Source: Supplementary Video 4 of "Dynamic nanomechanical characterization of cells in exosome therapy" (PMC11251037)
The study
The authors grow human endometrial stromal cells on soft polyacrylamide gels, injure them with the drug mifepristone (48 h), then replace the drug with exosomes (vesicles of about 100 nm) from human umbilical cord mesenchymal stem cells. They measure the forces cells exert on the gel and follow cell behaviour during treatment.

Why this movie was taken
It gives a wide view of many cells at once in the early stage of exosome treatment, on collagen-coated gel of 5.8 kPa stiffness. The text discusses it with mifepristone-injured cells; the movie's own caption does not state the injury or the exosome dose. It is a single transmitted-light panel with no fluorescent marker, so only cell outline and brightness are seen. The printed clock runs from about 0 to about 3 h, roughly 1 min per frame; its digits are partly blurred. That clock zero is the moment of exosome addition is likely but not stated. Scale bar 50 µm.

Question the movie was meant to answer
Does the shape of the cells change during the first hours of exosome treatment, and if so how, when and in how many cells?

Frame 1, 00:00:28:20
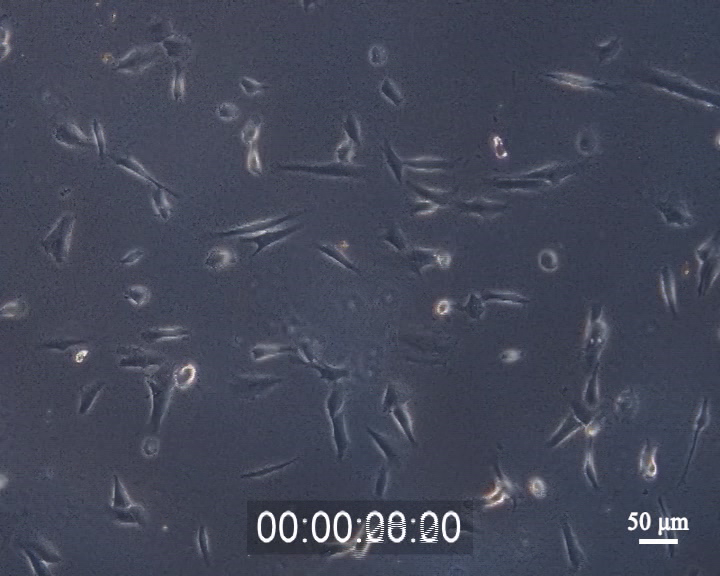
Human endometrial stromal cells are the fibroblast-like cells of the uterine lining. On this gel their integrins grip the collagen coat, and actin bundles pulled by myosin transmit force through those adhesions into the soft substrate. Cell shape therefore reflects a balance between adhesion and protrusion, which spread the cell, and contraction, which draws it in. Mifepristone blocks progesterone and glucocorticoid receptors and, at injurious doses, can reduce stromal cell survival. The experiment asks whether stem-cell exosomes shift that balance within hours. Such an early response would probably act through surface signalling or vesicle uptake on the existing cytoskeleton, before much new protein could accumulate. The exosomes themselves are too small to resolve here.

At the start, most cells are attached and polarized: they are thin spindles with tapered ends, roughly 40 to 120 µm long, with some broader, angular cells among them. They are sparse, touching only in pairs or short chains, so each shape depends largely on the cell's own grip on the gel. A minority are round; the brightest, with strong phase halos, stand tall and are probably poorly attached, dying or dividing. One frame cannot separate these, nor show whether drug injury caused the rounding. This mixed population is the baseline.

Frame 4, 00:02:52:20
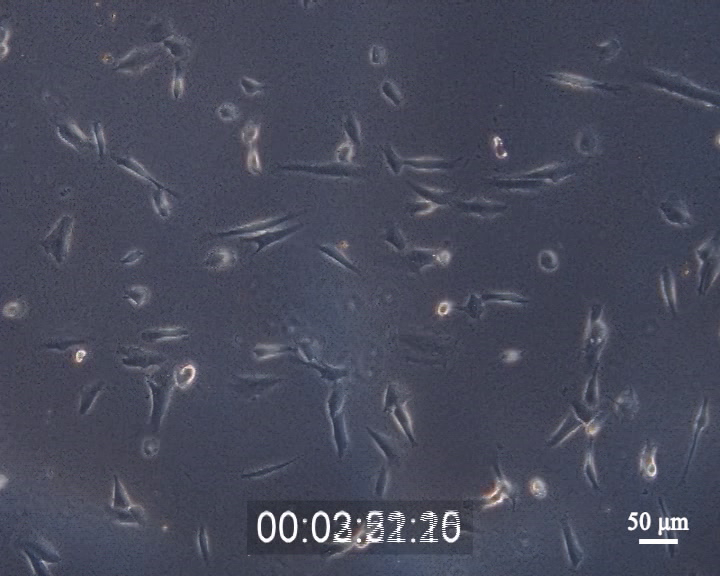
In the first 2.4 minutes most stromal cells hold their shape, while a few are already drawing in. The long spindles keep their length and position, so adhesion and myosin tension probably stay balanced there, and no population-wide spreading or contraction appears. The exceptions change from one minute to the next: a tailed cell at the left edge pulls in its tail and starts to round, an angular cell in the upper-central cluster shortens its long lower process by about 10 µm, and an angular cell near the right edge becomes smoother in outline. The broad cell beside a short spindle at the upper left narrows as its margin is drawn in. Contraction probably outpaces adhesion at these edges; within minutes this must use adhesions and myosin already in place. Lingering drug injury, ordinary migration, handling or exosomes could each cause it, and without an untreated comparison the movie cannot choose.

The brightest round cells neither respread nor divide, but an interval this short cannot tell mitotic from poorly attached or dying cells.

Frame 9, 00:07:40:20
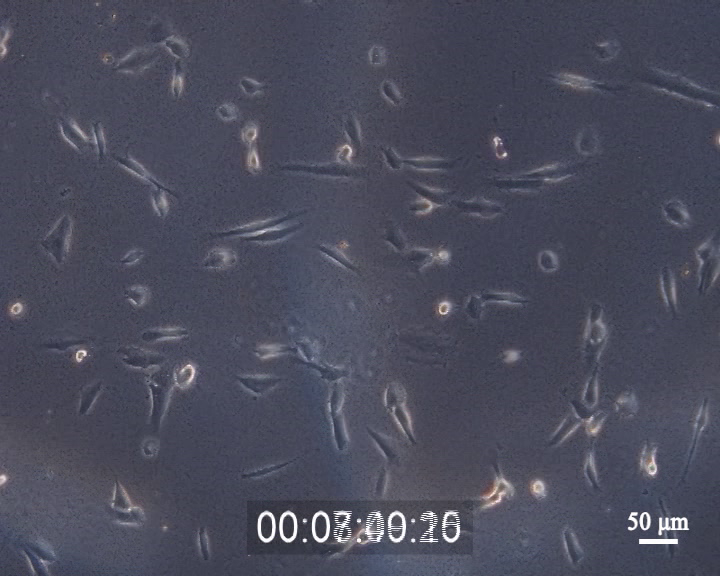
A few stromal cells keep drawing in while most hold their shape, so the response so far is local retraction rather than population-wide spreading. Of the pair of parallel spindles left of centre, the lower cell loses its side process abruptly, within about a minute at 5 to 6 min, and slims against its neighbour. The other changes are gradual: the left-edge cell shrinks steadily into a small bright ball by about 6 min, and the oval cell near the right edge keeps rounding through the whole interval. The sudden loss fits an adhesion releasing under existing myosin tension. The steady shrinkage fits adhesions turning over, or contractility rising; neither needs new protein. Because these distant, untouching cells change at different paces, they need not be answering one synchronous trigger, although a shared stimulus acting on cells with different grip remains possible.

No round cell respreads, but at under 8 min that says little about exosome rescue.

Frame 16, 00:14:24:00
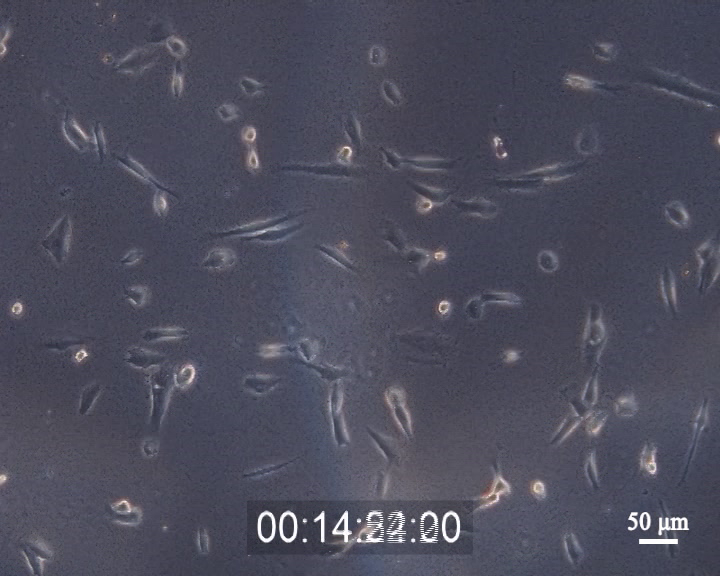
More stromal cells are pulling in their ends, each on its own schedule, so contraction is still overcoming adhesion locally. Near the lower left edge, a cell with a tall pointed process loses roughly 15 to 20 µm of it within about a minute near 9 min, then draws in some 10 µm more over the next few minutes and ends compact and bright. A jump followed by slower shortening suggests that a tip adhesion failed, the tensed process recoiled, and myosin gathered up the rest. Abrupt retraction of a narrow end also occurs during ordinary fibroblast migration [PMC10881163], so it need not mean damage.

Other ends shorten more slowly or later: a triangular cell left of centre loses its corners, and at the upper right a tapered cell draws in one end, which brightens as it probably thickens. The lower cell of the upper-central cluster rounds up between about 11 and 14 min.

This staggered timing suggests that cells differ in how firmly they grip. Most long spindles, including the parallel pair, still hold, and no clear respreading appears. Retraction could reflect lingering injury, handling or exosomes, and without untreated cells these cannot be separated.

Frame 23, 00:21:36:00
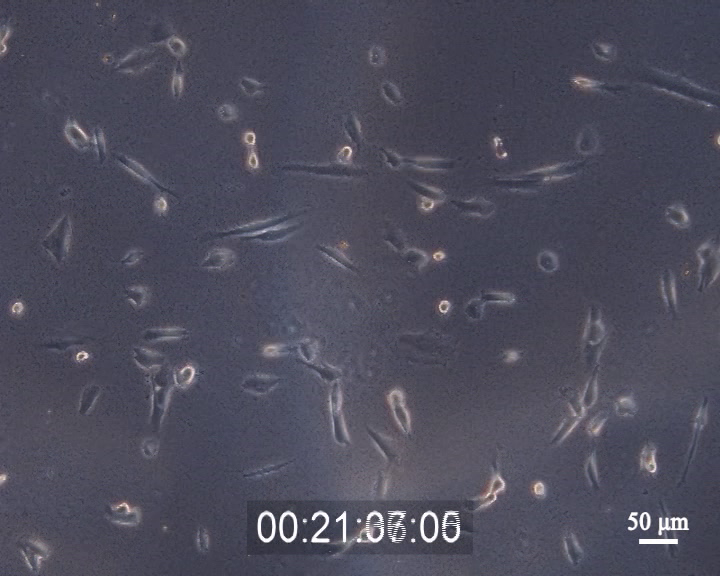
The minority of stromal cells that are losing grip keep contracting, now mostly by slow drawing-in rather than abrupt recoil. At the upper left, the elongated cell beside a short spindle shortens into a brighter oval over several minutes. The small cell at the lower end of the nearby long spindle also becomes rounder and brighter, and a flat cell in the lower-left cluster pulls in its outer edge. The tapered cell at the upper right keeps withdrawing its bright end. Brightening with shrinkage fits a cell body thickening as its footprint falls. Gradual shortening probably reflects peripheral adhesions turning over under steady myosin pull.

Most long spindles, including the parallel pair, and the very flat central cell hold their outlines, so contraction remains selective. Firmer adhesions or less drug damage could explain their resistance. No cell clearly respreads or divides. By about 22 min, there is no visible sign of shape rescue, though exosome uptake and signalling could be under way unseen.

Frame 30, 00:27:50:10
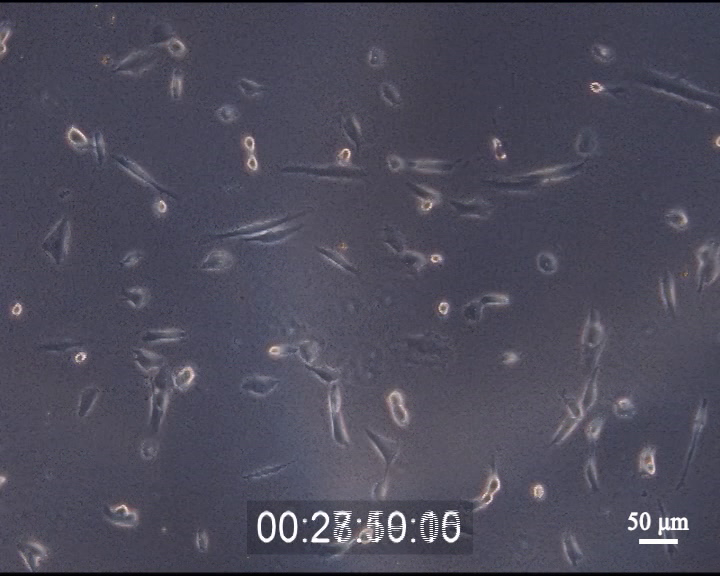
Contraction is still winning in the weakly anchored minority, and more stromal cells are losing their pointed ends. The tapered cell at the upper right steadily withdraws its bright end into a small, tight knob, the left-hand cell beside the upper-central spindle rounds up, and an angular cell in the lower-right chain draws together into a compact oval that still keeps one corner. Near the lower centre, a teardrop-shaped body shortens into two blunt lobes. This could be two touching cells or one constricted cell, and without separating daughters it is not evidence of division.

One neighbour below it behaves differently: a narrow cell broadens into a triangle, still linked to the cell beneath. It may be spreading a thin lamella, or being pulled sideways.

The left-hand cell's rounding and the triangle's thin margin both appear in the single step near 24 min where the image border shifts, so a recording break may make gradual changes look sudden. The knob and the two-lobed body change smoothly across it. Long spindles still hold, so one broadened cell is not population-wide rescue.

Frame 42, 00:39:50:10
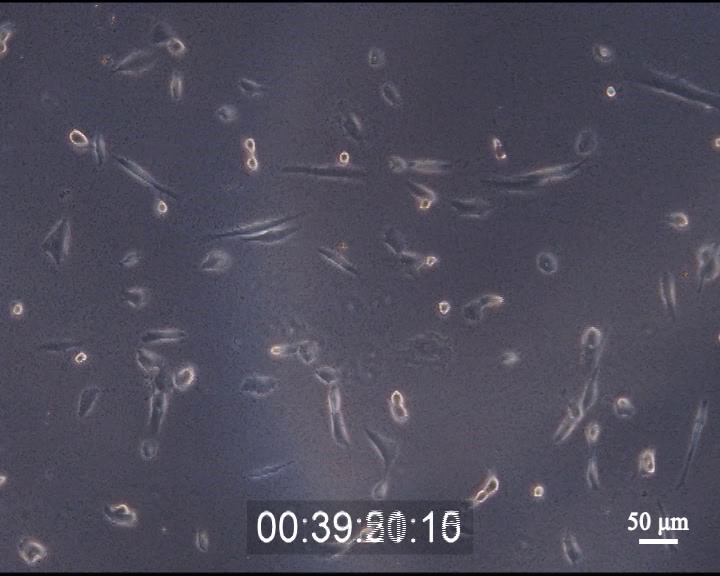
Contraction continues to win in the weakly gripped minority, and it now looks like whole-cell collapse onto remaining anchors. At the upper right, the knob-shaped cell moves steadily about 20 µm toward its own tail over some 12 min and ends as a small ball with almost no tail. That smooth pace fits myosin reeling the body along a tether still attached to the gel better than an adhesion snapping, though directed migration cannot be excluded.

More gradually, the bright lobed cell at the lower right shortens its upper process, and the top cell of the right-hand chain loses its pointed end as its body brightens. The angular cell between the lower-central cluster and the spindle below it rounds late in the interval.

The two-lobed cell's upper lobe narrows and brightens, but no daughters separate, giving division no support. The triangular neighbour broadens no further, weakening the case for sustained spreading. Most long spindles keep their hold, so by about 39 min retraction remains selective, with no population-wide shape rescue.

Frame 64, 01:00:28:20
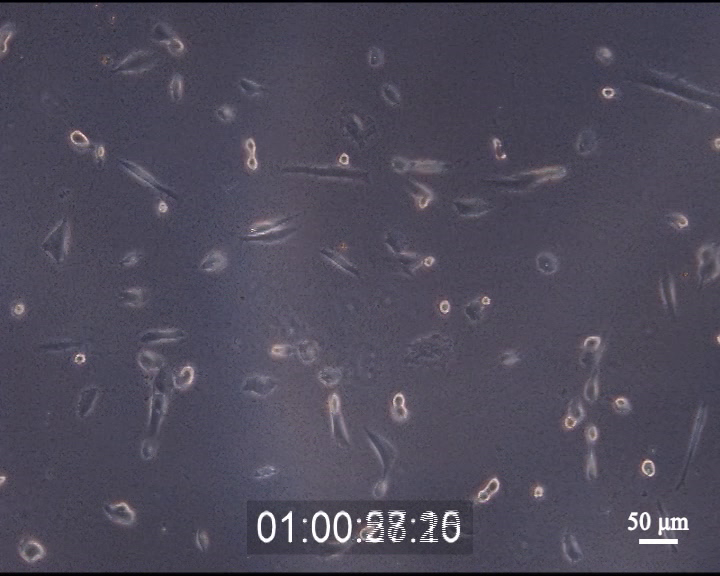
Contraction is now overcoming some spindles that had seemed firmly held, so resistance among these stromal cells was partly a delay. The parallel pair keeps its length until about 57 min, then within a minute or two its upper cell loses some 35 µm from its left end and the lower cell also shortens there, leaving a shorter, thicker pair. At nearly the same time, the long spindle to its upper right loses its fine outer tip, away from the pale round neighbour, and ends blunt and bright by about 59 min. The short spindle beside the upper-left oval cell gathers into a small bright body between about 50 and 60 min. Such quick shortening after a long hold suggests tip adhesions failing under stored or rising actomyosin tension; the near coincidence of distant cells could be chance.

Other cells yield on separate schedules: the bright process right of centre beads into a ball by 46 min, a thin spindle near the lower centre holds until about 50 min and then collapses within several minutes, and a chain cell at the lower right rounds. One upper-central cell gains a broad, uneven margin late, which could be respreading or blebbing. Several long spindles still hold, so retraction is spreading, without population-wide rescue at one hour.

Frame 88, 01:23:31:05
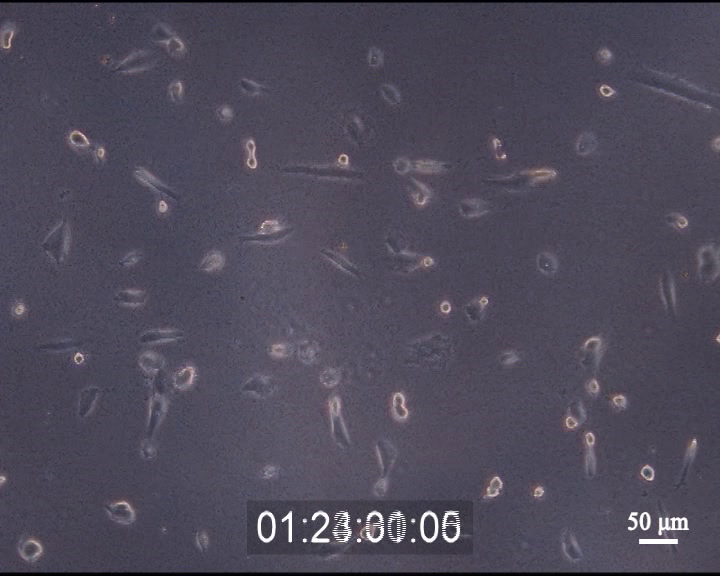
Retraction keeps spreading through the stromal spindles, and it is strikingly one-ended. The far-right spindle loses roughly 40 µm from its upper end, starting at about 1 h 06 min and continuing for the rest of the interval as the end brightens, while its lower end stays put. The upper-left spindle draws in its outer end, mostly late, with its opposite end still fixed. Neither fixed end advances, which argues against ordinary migration; more likely the weaker adhesions yield and actomyosin gathers the body toward the stronger anchor.

In the parallel pair, the upper cell bunches into a compact bright mass while its neighbour stays elongated, so cells sharing the same gel patch still differ. A right-hand chain cell rounds by about 1 h 12 min, the bright lobed cell at the lower right shortens into a compact body, and the crescent cell near the lower centre shortens.

The upper-central cell still carries its broad, uneven margin, so this is not a momentary bleb. It neither widens further nor becomes a spindle, which makes it at most a local, incomplete respreading. The two-lobed cell still yields no separated daughters. Several spindles hold, and no population-wide shape rescue is visible.

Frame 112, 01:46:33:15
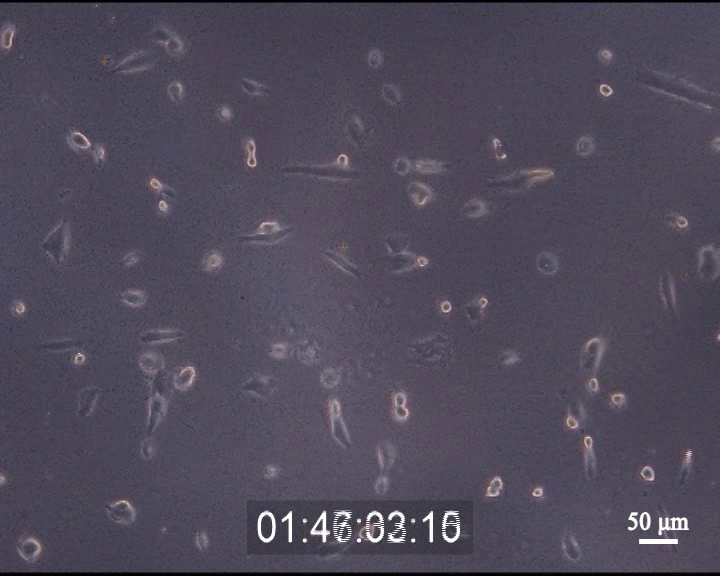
Contraction completes in some stromal cells that had begun to yield, and the upper-left spindle shows it best. Its outer end withdraws by roughly 25 µm more, at a fairly even pace until about 1 h 43 min, when it slows. The body gathers into a small bright mass, while the opposite, darker tail recedes by only a few micrometres. A steady glide rather than a single jump suggests peripheral adhesions giving way one after another under myosin pull, leaving the tail as anchor.

Elsewhere the change is gradual: the oval cell left of centre and the short cell below and to its left become rounder, as does the cell below the upper-central bright-ended pair, mainly late. The far-right spindle loses roughly another 15 µm from its upper end.

The two-lobed cell looks more constricted but still releases no daughters. Several long spindles and the large triangular cell hold, so at about 1 h 46 min adhesion loss remains selective, with no clear new respreading. Whether exosomes slow or promote it cannot be judged without untreated cells.

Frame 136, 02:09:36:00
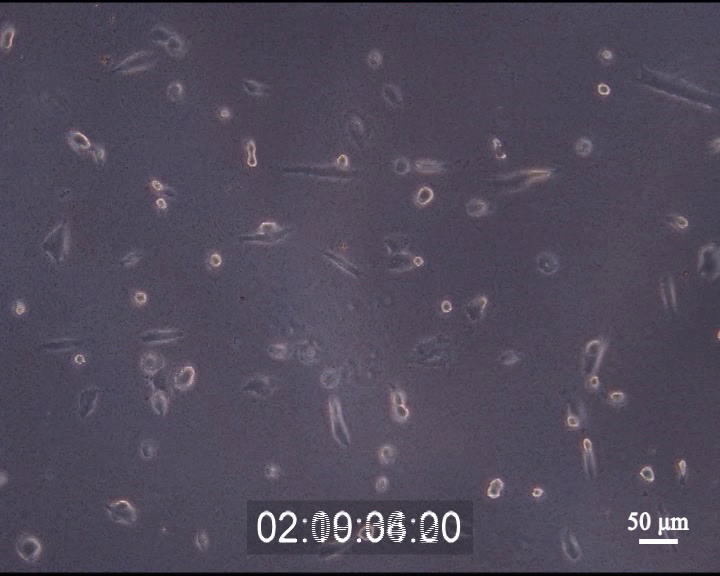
Contraction now carries several stromal cells from partial retraction to near-complete rounding. In the lower-left cluster, the long cell beneath the pale round one holds until about 1 h 54 min, then within about a minute or two withdraws its lower end by some 20 to 25 µm, leaving the round cell below it isolated. That speed again suggests sudden adhesion failure under myosin tension. The far-right spindle continues its slower course, losing roughly 15 µm more by about 1 h 55 min and ending as a short, bright body. The cell below the upper-central bright-ended pair closes into a bright ring more gradually, over about 1 h 50 to 2 h 06, and the oval cell left of centre also rounds up.

The narrow cell that broadened into a triangle near the lower centre shrinks slowly and ends round, with a clear gap from its neighbour, so its broadening was not lasting recovery.

Two cells hint at the opposite: the forked cell near the lower centre loses its bright upper bulge and looks more evenly slender, while the two-lobed cell regains a short upper tip without dividing. Local re-adhesion or flattening is possible, but many spindles simply hold, and population-wide rescue remains absent.

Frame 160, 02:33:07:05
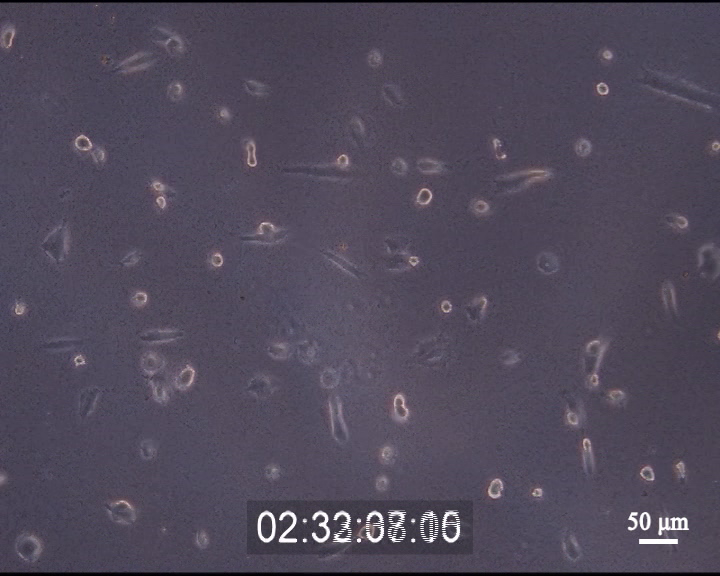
Contraction has slowed mostly to finishing touches: stromal cells that had already lost much of their grip round up further, while spread cells largely hold. The upper-left oval cell, which rounded early beside a short spindle, shortens from about 40 to 30 µm and becomes nearly circular, mainly between about 2 h 10 and 2 h 30 min, while the remnant of that spindle stays beside it. The collapsed longer spindle nearby hardly changes. The cell at the right edge of the upper field becomes a small ring, and the oval cell beside the rounded cell under the bright-ended pair closes up at about 2 h 18 to 2 h 25 min. With few adhesions left to oppose it, cortical tension probably pulls these bodies toward a sphere.

The two-lobed cell gradually loses the short tip it had regained, becoming compact by about 2 h 29 min, so that tip was not lasting re-adhesion. It still releases no daughters some two hours after its constriction appeared, making division very unlikely. The flat, pointed cell left of the lower-central cluster slowly draws in its corners.

Several long spindles and the large triangular cell hold. Slower rounding alone does not show exosome rescue, since the remaining cells may simply grip better, and no clear respreading appears.

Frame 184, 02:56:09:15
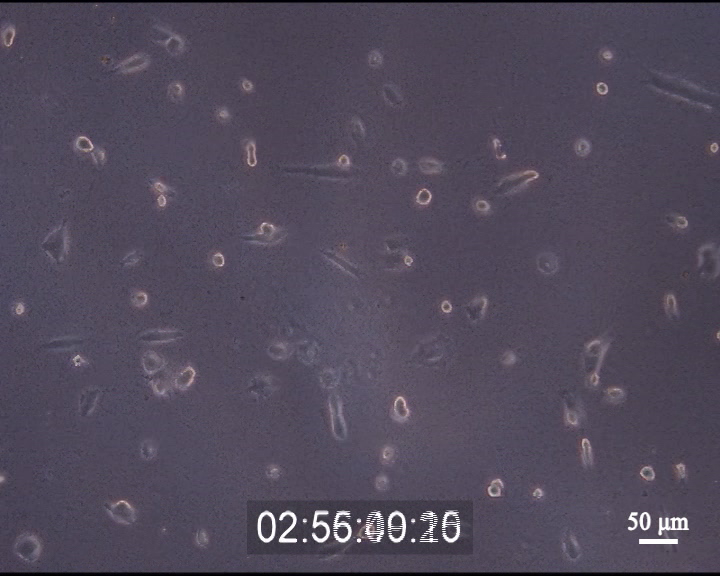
Contraction is still claiming new stromal cells nearly three hours in, including some that had held from the start. A slim spindle near the right edge, well above the already collapsed far-right one, loses roughly 20 to 25 µm from its upper end, mostly by about 2 h 45 min, and brightens as it probably thickens. A short spindle left of the upper centre holds until about 2 h 40 min, then gathers into a bright ball by about 2 h 48 min, its body shifting roughly 10 µm. Their remaining adhesions probably gave way under myosin tension.

Other cells yield slowly. The bright-tipped spindle right of the upper centre draws its tip in by about 15 to 20 µm across the interval, and the elongated cell near the upper left closes into a blunter oval. The two-lobed cell smooths into a single compact body without dividing, as expected if cortical tension erases its constriction.

Several long spindles and the large triangular cell still hold; a slow loss of image sharpness makes the flattest cells too faint to judge. Shape therefore does change, cell by cell and towards rounding, with no sustained respreading visible. Whether exosomes limit or contribute to it remains undecided without untreated cells.

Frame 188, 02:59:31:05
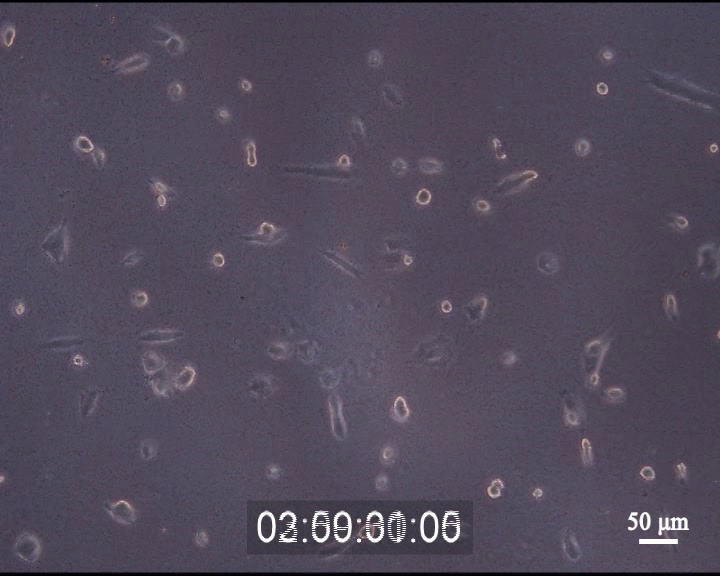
The stromal cells hold nearly still over these last three minutes or so. The remaining spindles, the large triangular cell and the bright-tipped spindle keep their outlines, and the rounded cells neither respread nor divide. In cells that are still elongated, adhesion probably balances myosin pull for now. In the rounded ones, cortical tension meets little opposition. Given how intermittently cells gave way earlier, so short a pause does not show that retraction has ended or that exosomes have stabilized the survivors.

Over the whole three hours, cells at least twice as long as wide have fallen from roughly 34 to 17 of about 70 bodies, while nearly round ones have risen from about 22 to 35. Shape therefore changes in many cells, one by one and mainly by retraction. Rounding need not mean dying: in another recording from this study, an exosome-treated stromal cell shortened at about 3 to 4 h with its traction rising, stayed compact, and elongated again after about 6 h. Whether these cells would do the same is beyond this movie. Persisting drug injury, culture conditions or exosomes could contribute to what is seen here.

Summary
Endometrial stromal cells keep their shape through a balance: integrin adhesions grip the collagen coat, while actomyosin pulls inward on the soft gel. At 0:28 most are spindles or angular cells, with a round minority. From the first minutes, individual cells lose ends. Near 9 min a pointed process at the lower left recoils within about a minute, and by about 39 min the tapered cell at the upper right has collapsed into a small ball. Around 50 to 60 min, spindles that had held, including the parallel pair, shorten within minutes. The far-right spindle withdraws its upper end from about 1 h 06 to 1 h 55 min, the upper-left spindle gathers into a bright body by about 1 h 43 min, and a long lower-left cell recoils near 1 h 54 min. Later, many compact cells round further, probably by cortical tension, although two more spindles yield between about 2 h 30 and 2 h 48 min. By 2 h 59 min nearly round cells outnumber clearly elongated ones about two to one. A few spindles and the large triangular cell persist. Retraction could mean adhesions failing, contractility rising, or both; this movie does not report force.

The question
Yes, shape changes, mainly by retraction and rounding. It begins within minutes, continues to nearly three hours, and affects cells one by one. Of about 70 bodies, those at least twice as long as wide fall from roughly 34 to 17, and nearly round ones rise from about 22 to 35; most of the shift is over by about 2 h 15 min. These counts are approximate because touching cells merge. The frames at 0:28, 1 h 00 and 2 h 59 show this best; 14:24 shows the early start. Broadening near the lower centre did not last, an upper-central cell's uneven margin lasted about an hour or more without becoming a spindle, and I saw no sustained respreading or completed division. The supplement describes this movie as contraction and rounding early in exosome treatment, which fits. It does not show that exosomes cause, slow or reverse the change: dose and injury are unstated, no untreated field is shown, and residual drug, medium change, light or poor stage conditions could all round cells.

The study's other recordings give context. One exosome-treated injured cell rounded at about 3 to 4 h while its traction rose, then elongated again after about 6 h; another stayed a spindle for 5 h. In an actin-labelled recording starting 3 h after exosome addition, compact cells spread again. A cell given mifepristone lost traction within minutes but stayed spread for the next half hour. So rounding here may be a temporary contractile phase rather than failing health, but these are few cells, and this movie ends too early to tell.

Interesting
1. Retraction is often one-ended. The upper-left, upper-right and far-right cells shorten toward an end that nearly stays put, some by a jump within about a minute and others by a glide over tens of minutes. This could mean unequal adhesion strength. The pattern is fairly certain, the cause a guess. Image paxillin with traction maps, and test whether blebbistatin prevents collapse: raised force would point to contraction, falling force to lost adhesion.

2. Neighbours on the same gel differ: one cell of the parallel pair bunches up while the other stays elongated, and a few spindles last three hours. This could reflect differing drug damage, exosome uptake or adhesion. Uptake by mifepristone-injured stromal cells has been followed from 0.5 h and rises with time [PMC7204211], so it could already vary between these cells. The difference is clear; its source is unknown. Track labelled exosomes and a viability dye in each cell, with matched vehicle controls.

3. Many rounded cells stay in place for an hour or more, and an upper-left dumbbell persists from about 25 min without separating. Its two bodies are already distinct in the first frame, so two touching cells are more likely than one dividing cell. Residual tethers could hold living or dying cells; I am confident of the persistence only. Nuclear, membrane and caspase labels, followed by gentle washing and overnight imaging, would show whether these rounded cells are alive and can respread.

